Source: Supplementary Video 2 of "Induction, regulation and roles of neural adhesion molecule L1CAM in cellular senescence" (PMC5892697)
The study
The authors compare cell-surface proteins of proliferating and senescent human cells, mainly BJ skin fibroblasts, then study how L1CAM is regulated and whether its level relates to cell migration and adhesion.

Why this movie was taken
It is one of a pair of scratch (wound healing) assays; Video 1 shows proliferating BJ fibroblasts, this one replicatively senescent BJ fibroblasts, which were passaged until they stopped proliferating (about population doubling 85). A confluent monolayer was scratched with a 10 µl pipette tip, the medium was replaced to remove floating cells, and the gap was followed by time-lapse on a Leica DMI6000. Single panel, transmitted light, greyscale; no fluorescent marker, and no L1CAM sorting or knockdown is mentioned for this movie. The file has 13 frames. The methods give 32 to 48 h of recording for such assays; the exact duration and interval of this movie are not stated, and there is no printed clock or scale bar.

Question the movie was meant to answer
How do replicatively senescent fibroblasts behave after a scratch, and how does the cell-free area change over time, for comparison with proliferating cells?

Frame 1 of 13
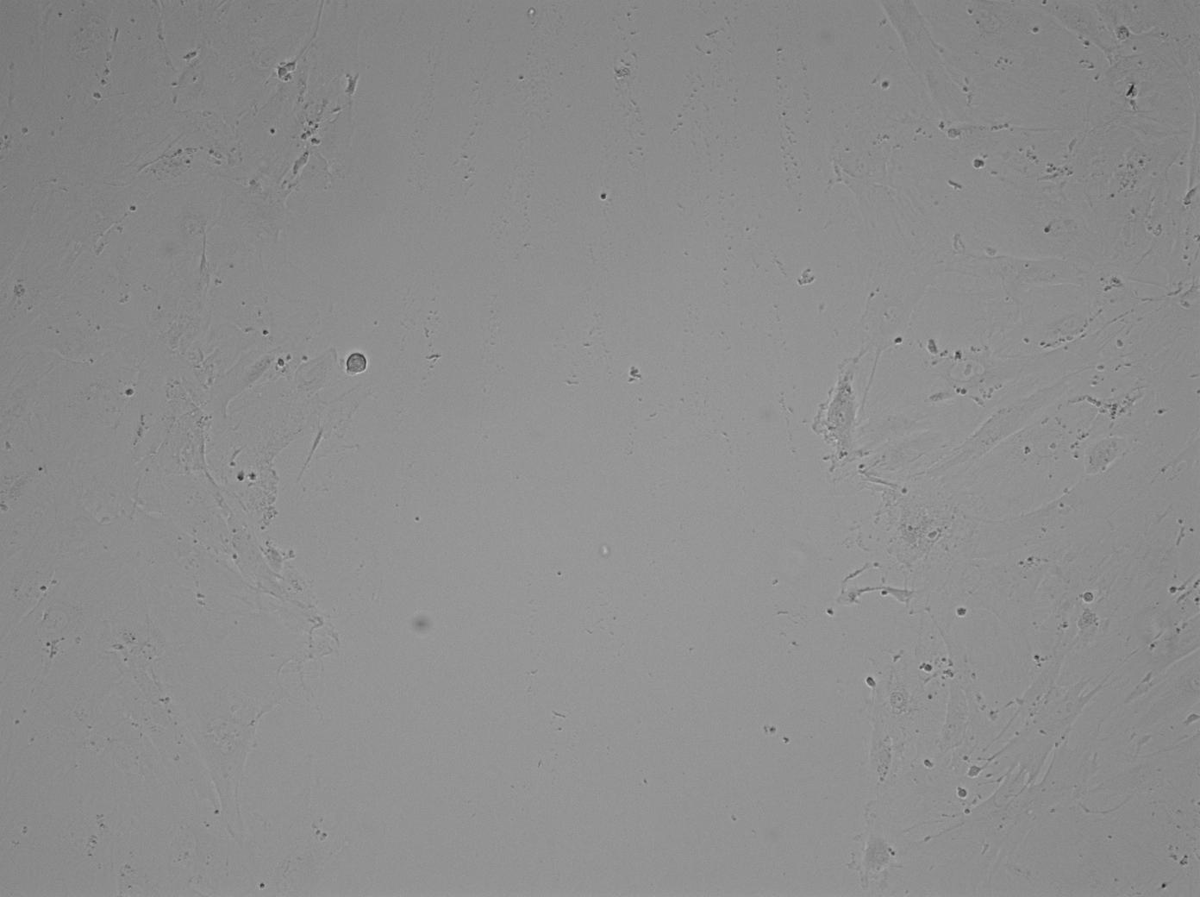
Two sheets of replicatively senescent BJ skin fibroblasts face each other across a freshly scratched, essentially cell-free strip about two fifths of the field wide. A fibroblast normally closes such a gap by crawling: actin polymerisation pushes out a lamellipodium, integrin adhesions grip the substrate, and myosin pulls the rear forward, with loss of neighbours at the edge freeing the cell to polarise. Proliferating cultures can also add cells. These cells have permanently left the cell cycle, so any closure here should come from spreading and migration, which is what the assay probes.

The cells are unlabelled and so thin that they give little contrast. Those behind the right margin look broad and flat, with large oval nuclei and granular cytoplasm, fitting the enlarged senescent form known from other work. The margins are ragged, and one edge cell is dense and granular with an irregular outline, probably injured or retracted by the tip. Rows of particles running along the gap are probably remnants of torn cells and matrix. A round cell at the left margin is probably loosened or dying, since mitosis is not expected here. No margin cell yet shows a clear broad lamellipodium reaching into the gap, so this is the baseline for its closure.

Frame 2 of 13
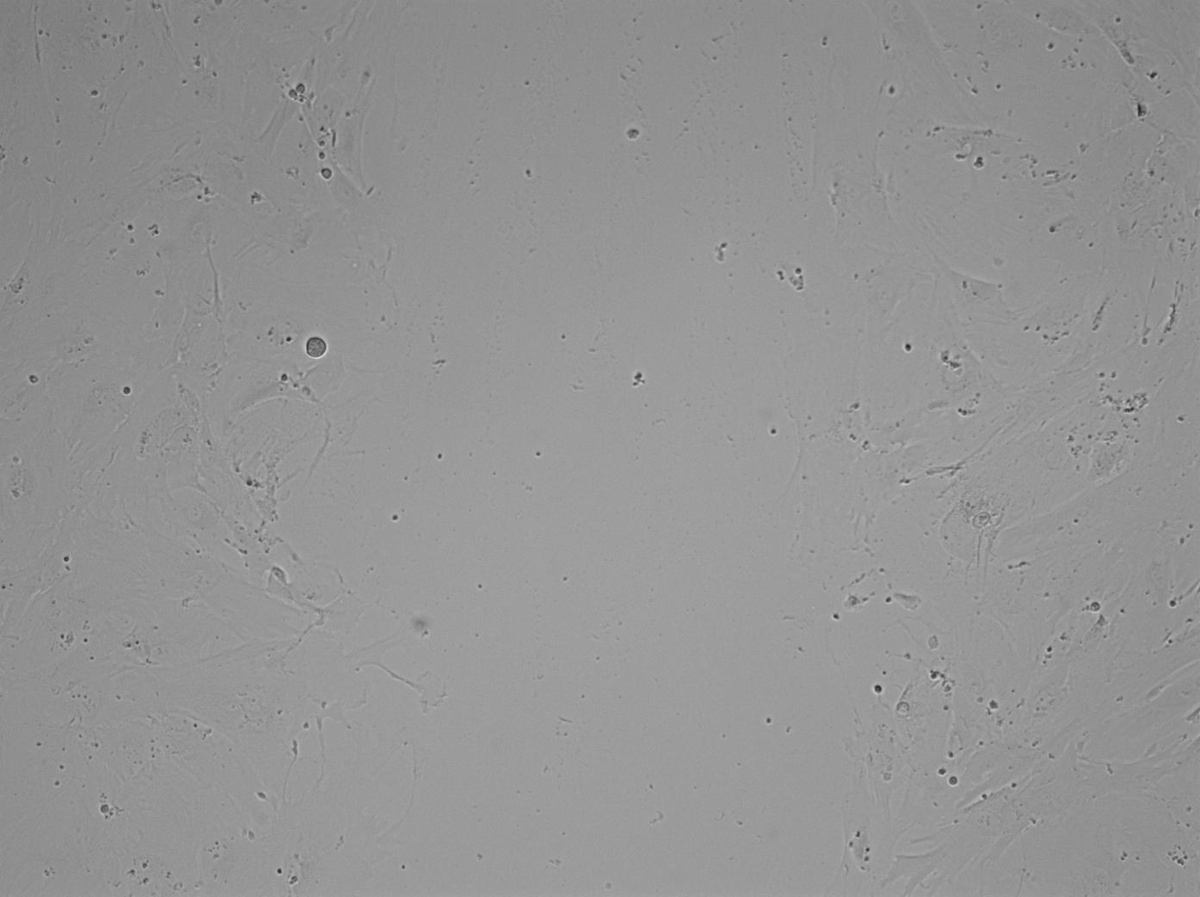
The edge cells have begun to respond on both sides, spreading thin protrusions onto the bare substrate, so the open strip has narrowed from about 44% to about 35% of the field width. Part of that step may be apparent, because thin margins show less contrast in the first frame. The clearest advance is on the lower left, where fibroblasts now send slender, partly branched processes and faint sheet-like edges beyond their former margin. Higher on that side, another cell has spread a flat edge inward. On the right, faint new outlines lie ahead of the old margin. The dense edge cell there is no longer compact; a thin outline and scattered granules occupy its place, so it probably respread, though detachment or breakdown is possible.

The particle rows in the gap keep their pattern, so the advance is real cell movement. Actin-driven spreading into the space freed by lost neighbours probably explains it, and the uneven advance suggests that cells act individually. The round cell has shifted back over the sheet without flattening or dividing, which fits a loosely attached cell.

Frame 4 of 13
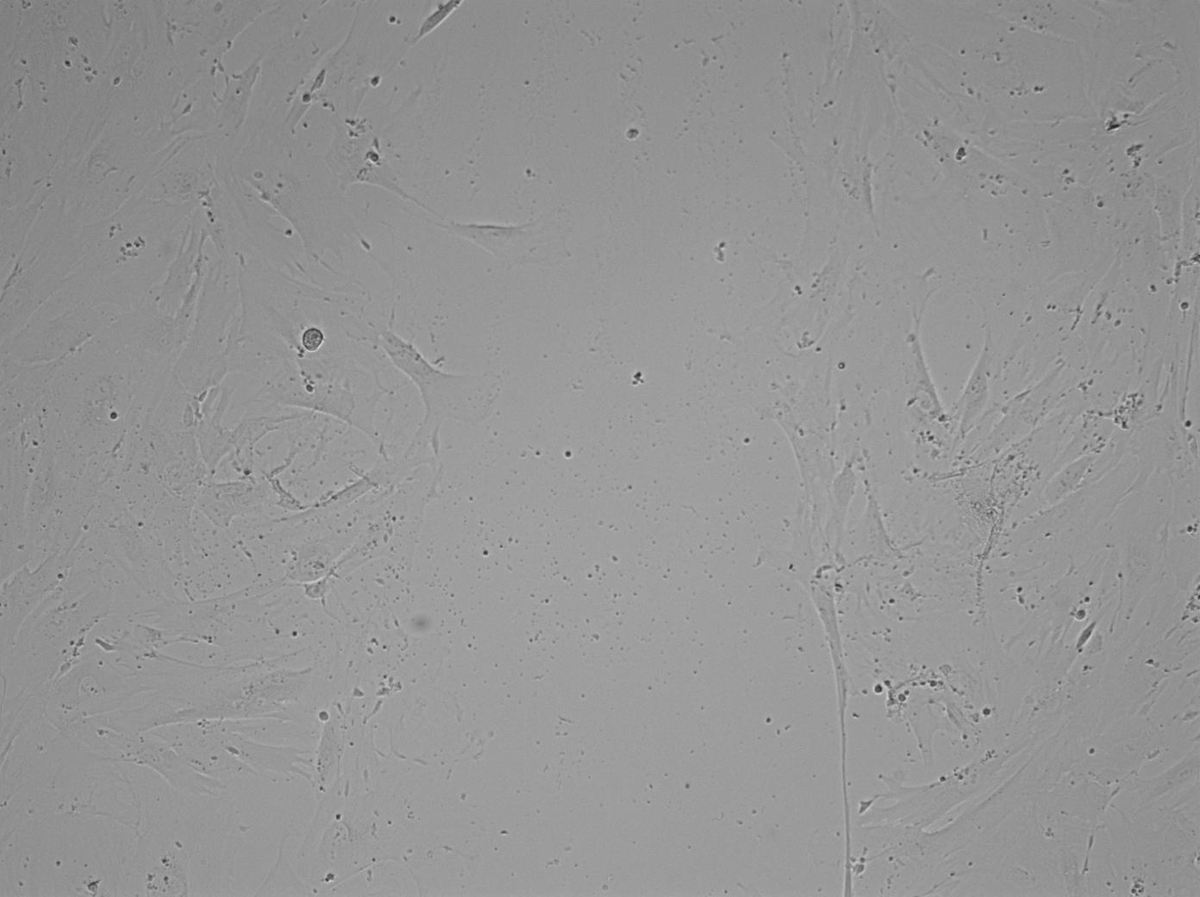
Individual left-margin fibroblasts have now polarised and are crawling into the gap, mostly in the second half of this interval. One is stretched across the former border, with a thin tail trailing back to the sheet and a faint fan ahead of its body. A neighbour below it has spread a broad, smooth-fronted lamella onto bare substrate. This shape fits actin pushing the front while adhesions still hold the rear. Neither cell appears to have divided, so migration and spreading explain the advance: permanent cell-cycle exit has not abolished motility.

The right margin has also moved in, on average about two thirds as far as the left, and the open strip is now about a quarter of the field wide. Several right-hand cells have become spindle-shaped, and one extends a very long, thin process along the wound edge rather than across it, so elongation there adds little to closure. The branched processes at lower left have not persisted in that form, suggesting exploratory extensions that were withdrawn or remodelled. New fine particles across gap and cells are probably settled debris. The round cell remains round and undivided.

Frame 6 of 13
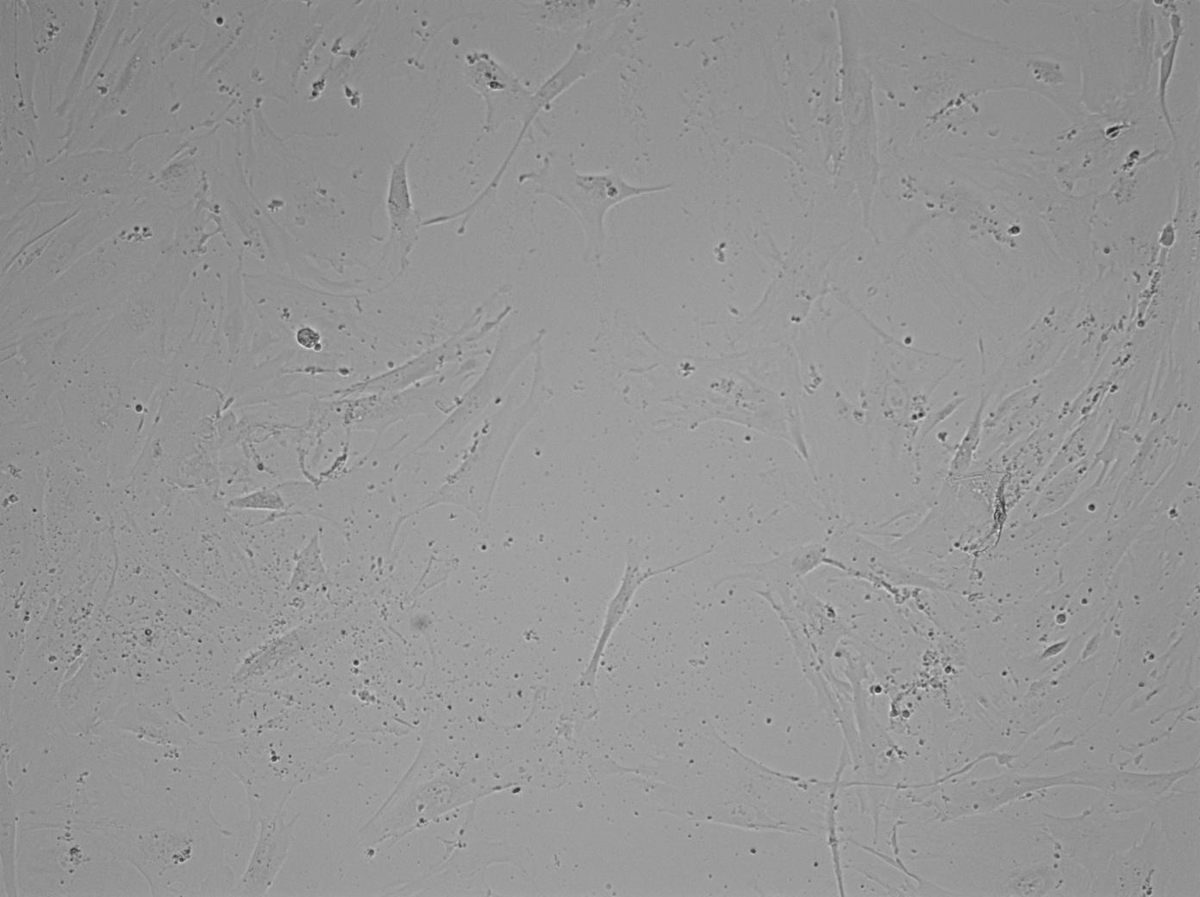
The senescent fibroblasts are now invading the gap from both margins as separate cells, so the bare strip is breaking into irregular patches rather than narrowing behind a continuous front. On the right, which earlier lagged, a spindle cell left the border early in the interval and now appears to lie in mid-gap, while a broad, granular cell has spread onto open substrate above it. On the left, several elongated cells reach inward side by side.

Two cells in the upper gap were stretched obliquely midway through; by the end one cell there is multipolar, with competing protrusions, and another trails a long tail. Polarity is probably being reset as cells lose neighbour contact, and slow adhesion release may explain the tail. Near the bottom, thin processes from opposite sides almost meet.

No dividing pair is visible, though sparse sampling could miss a mitosis. The round cell has become irregular and blebbed, strengthening the case that it is dying.

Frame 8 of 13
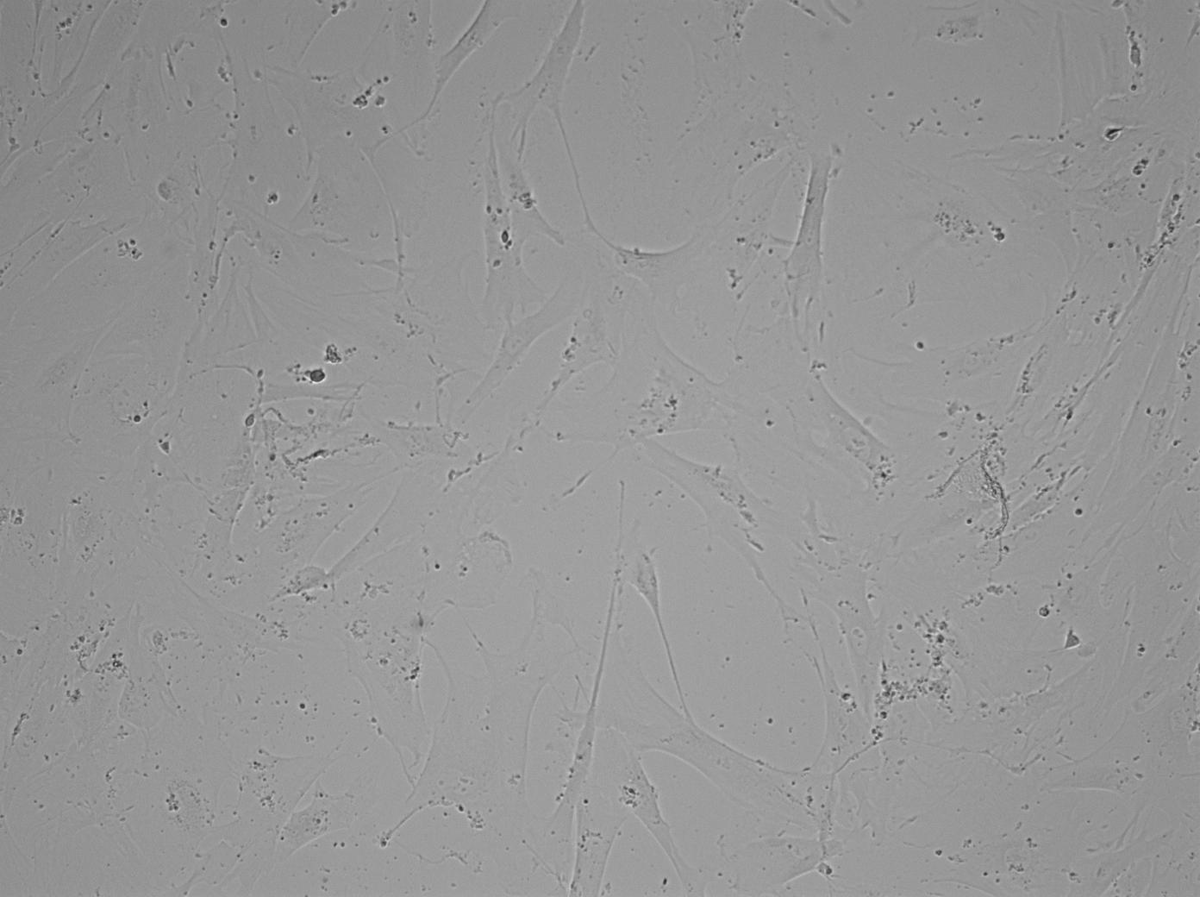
The senescent fibroblasts from the two sides have now met across the middle of the wound, so a loose bridge of overlapping cells divides the remaining bare substrate into an upper and a lower patch. The broad granular cell from the right has stayed spread in mid-gap while elongated left-hand cells reached it. Above it, the formerly multipolar cell has become drawn out, with a thin process linking it to a cell higher up. Broad, thin lamellae also fill much of the lower gap. Contact has not formed a tight sheet: cells remain oriented in different directions, as expected for fibroblasts that migrate individually.

Where one spindle cell lay in the lower gap, two lay side by side midway through; they have since separated, one trailing a long tail. The second probably crawled in, but an unsampled division by a residual cycling cell cannot be excluded. Elsewhere, spreading and migration account for coverage. The blebbed cell now appears as dark clumps, consistent with fragmentation after death.

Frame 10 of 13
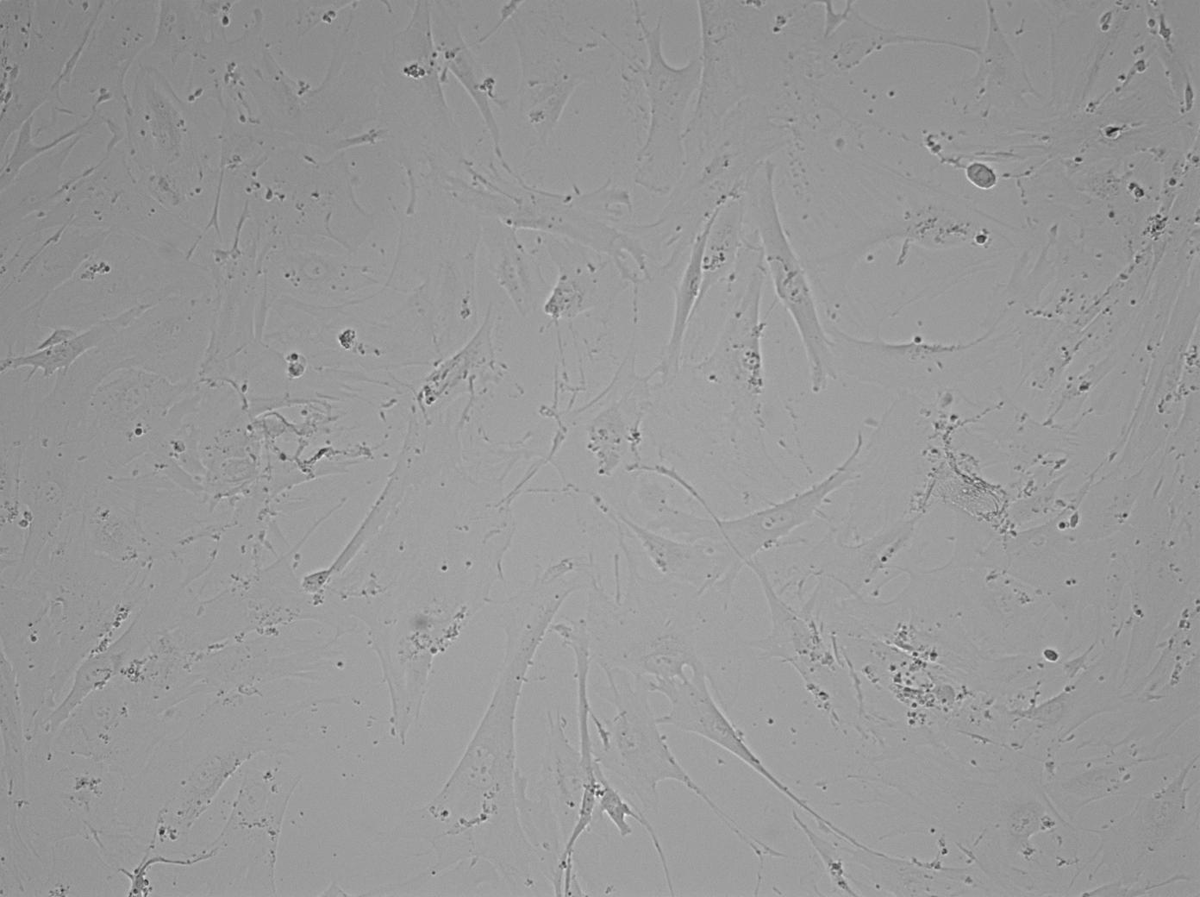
The senescent fibroblasts keep crawling after meeting, so the wound is being filled by cells that repeatedly reshape and change places rather than by two edges sealing. The mid-gap bridge has been rebuilt: a spindle cell stretched across from the left midway through no longer has that form, and a broad cell with a clear nucleus now lies to its right, crossed by a neighbour's thin process. Such overlap suggests that contact inhibition of locomotion is weak or brief here, although very thin lamellae can hide true borders. Several elongated cells converge in the upper gap, and a broad lamella has spread over part of the lower patch; small bare areas remain.

Near the left border, one cell's rounded end has stayed in place while its shaft lengthened toward the gap, probably a rear held by slow adhesion release. At upper right, where a flat cell with a visible nucleus lay midway through, a smooth oval cell is now tethered by thin beaded processes on both sides. A spread cell has probably rounded up in place and left retraction fibres. Mitotic rounding of a residual cycling cell would look like this, and so would rounding after partial loss of adhesion, which in other cells also leaves such fibres (PMC10165398); no daughter pair is visible.

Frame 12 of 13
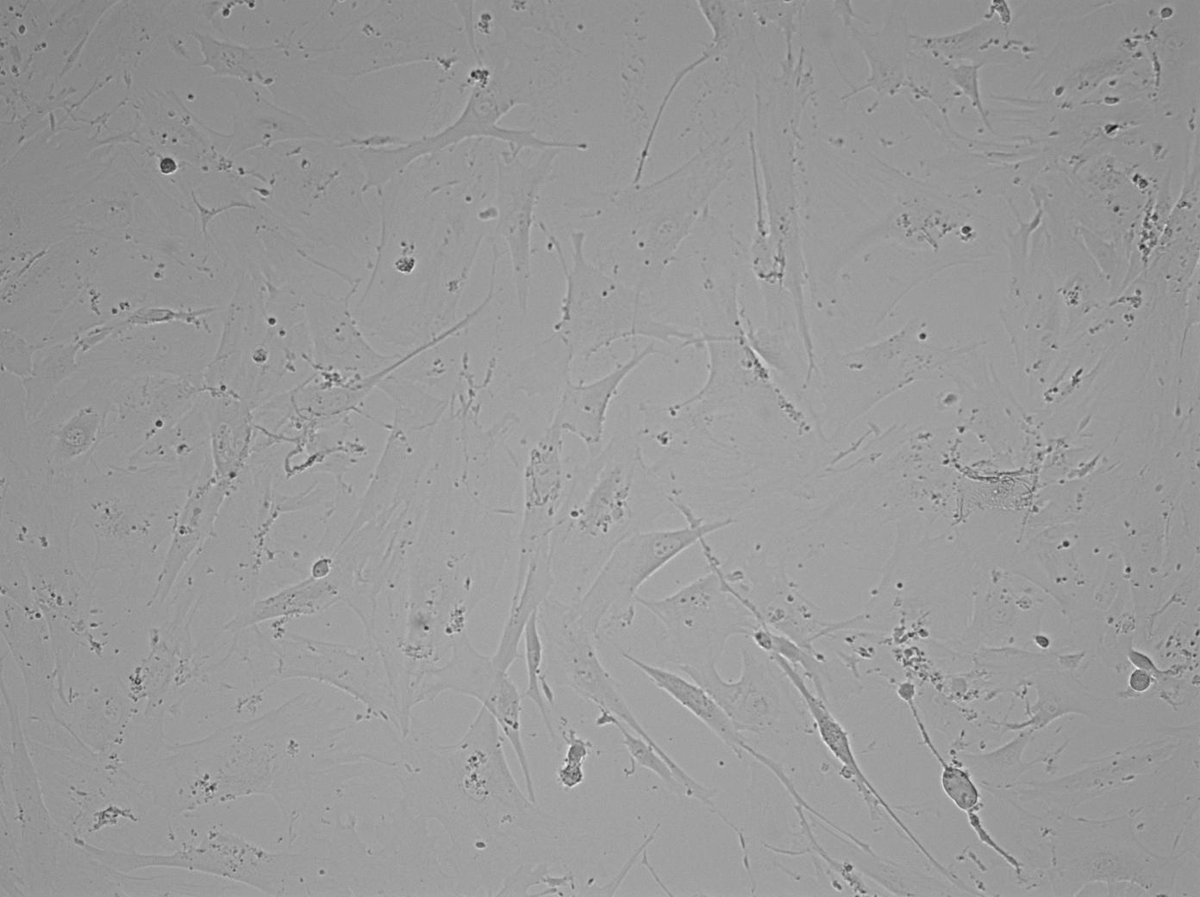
The senescent fibroblasts have largely filled the wound but have not settled: cells in the former gap still exchange positions and reorient. The mid-gap cell with the clear nucleus has turned and moved back toward the left, while the thin process crossing it has become beaded, suggesting retraction or breakdown. Below, several spindle cells now lie roughly parallel, probably guided by contact with neighbours or deposited matrix. Above, a flat cell with a visible nucleus covers ground that looked nearly bare, so thin spreading adds coverage without new cells.

Other cells round up, and some spread again. At the upper-right site a slender, spread cell lay along the same line by mid-interval, so the round cell there probably respread. Near the left edge a smooth sphere tethered by beaded fibres stood midway through, and an elongated cell lies at that site now. At lower right a flat, nucleated cell has been replaced by a swollen oval on beaded tethers, and further toward the right edge a smooth sphere touches a compact, tapered cell. Such transient rounding fits either mitosis of residual cycling cells or temporary loss of adhesion; the sphere and its neighbour are unequal, so they are not a clear daughter pair. By contrast, a branched cell in the lower gap has collapsed into a lobed clump, probably dying or detaching. The left-border bulb now adjoins a differently oriented spindle, weakening my anchored-rear reading.

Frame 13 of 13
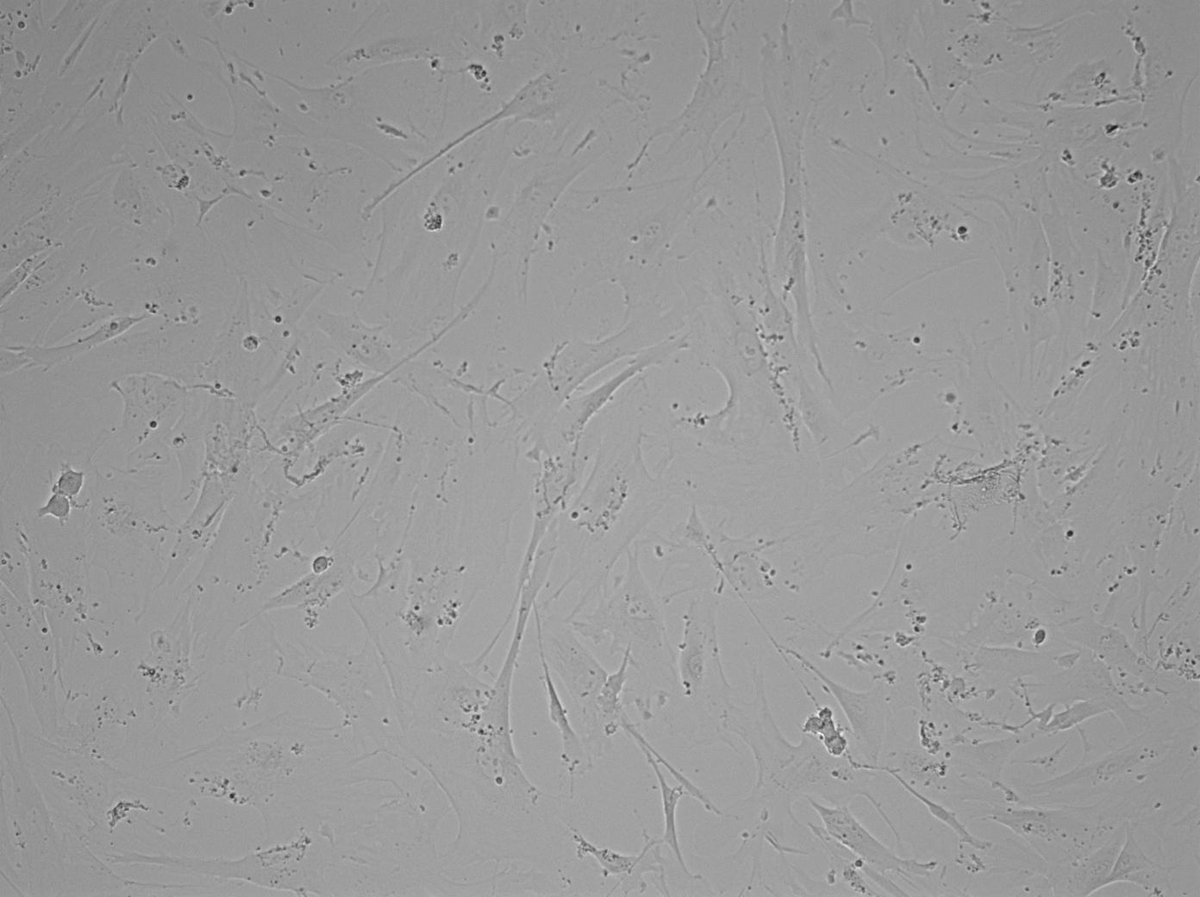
The senescent fibroblasts end with the wound almost entirely covered but still remodelling, so filling the space has not stopped their motility. The parallel spindles in the lower gap have dispersed, and flat, thin cells with visible nuclei now cover much of that ground. Above, the branched cell has been replaced by a spindle with one long tail, probably the same cell repolarised.

Rounding again has two outcomes. The tethered swollen cell at lower right has given way to a spread spindle at the same site, and the sphere near the right edge to flat, nucleated cells, so both probably respread. Where a granular spindle lay, however, there is now a lobed, blebbed clump on a thin strand, which suggests collapse and death; the earlier lower-gap clump is no longer recognisable.

Near the left edge, two compact, smooth, similar-sized bodies now adjoin, fringed by short retraction fibres, close to where a flat cell with one nucleus lay in the previous frame and is now missing. This is the best candidate for a division, just before the daughters respread: cultures called senescent can still contain proliferative cells (PMC6833332). Two cells rounding side by side, or one fragmenting, could look similar, and no later frame can decide. Spreading and individual migration still account for most closure; comparing its speed with proliferating cells requires known timing for both movies.

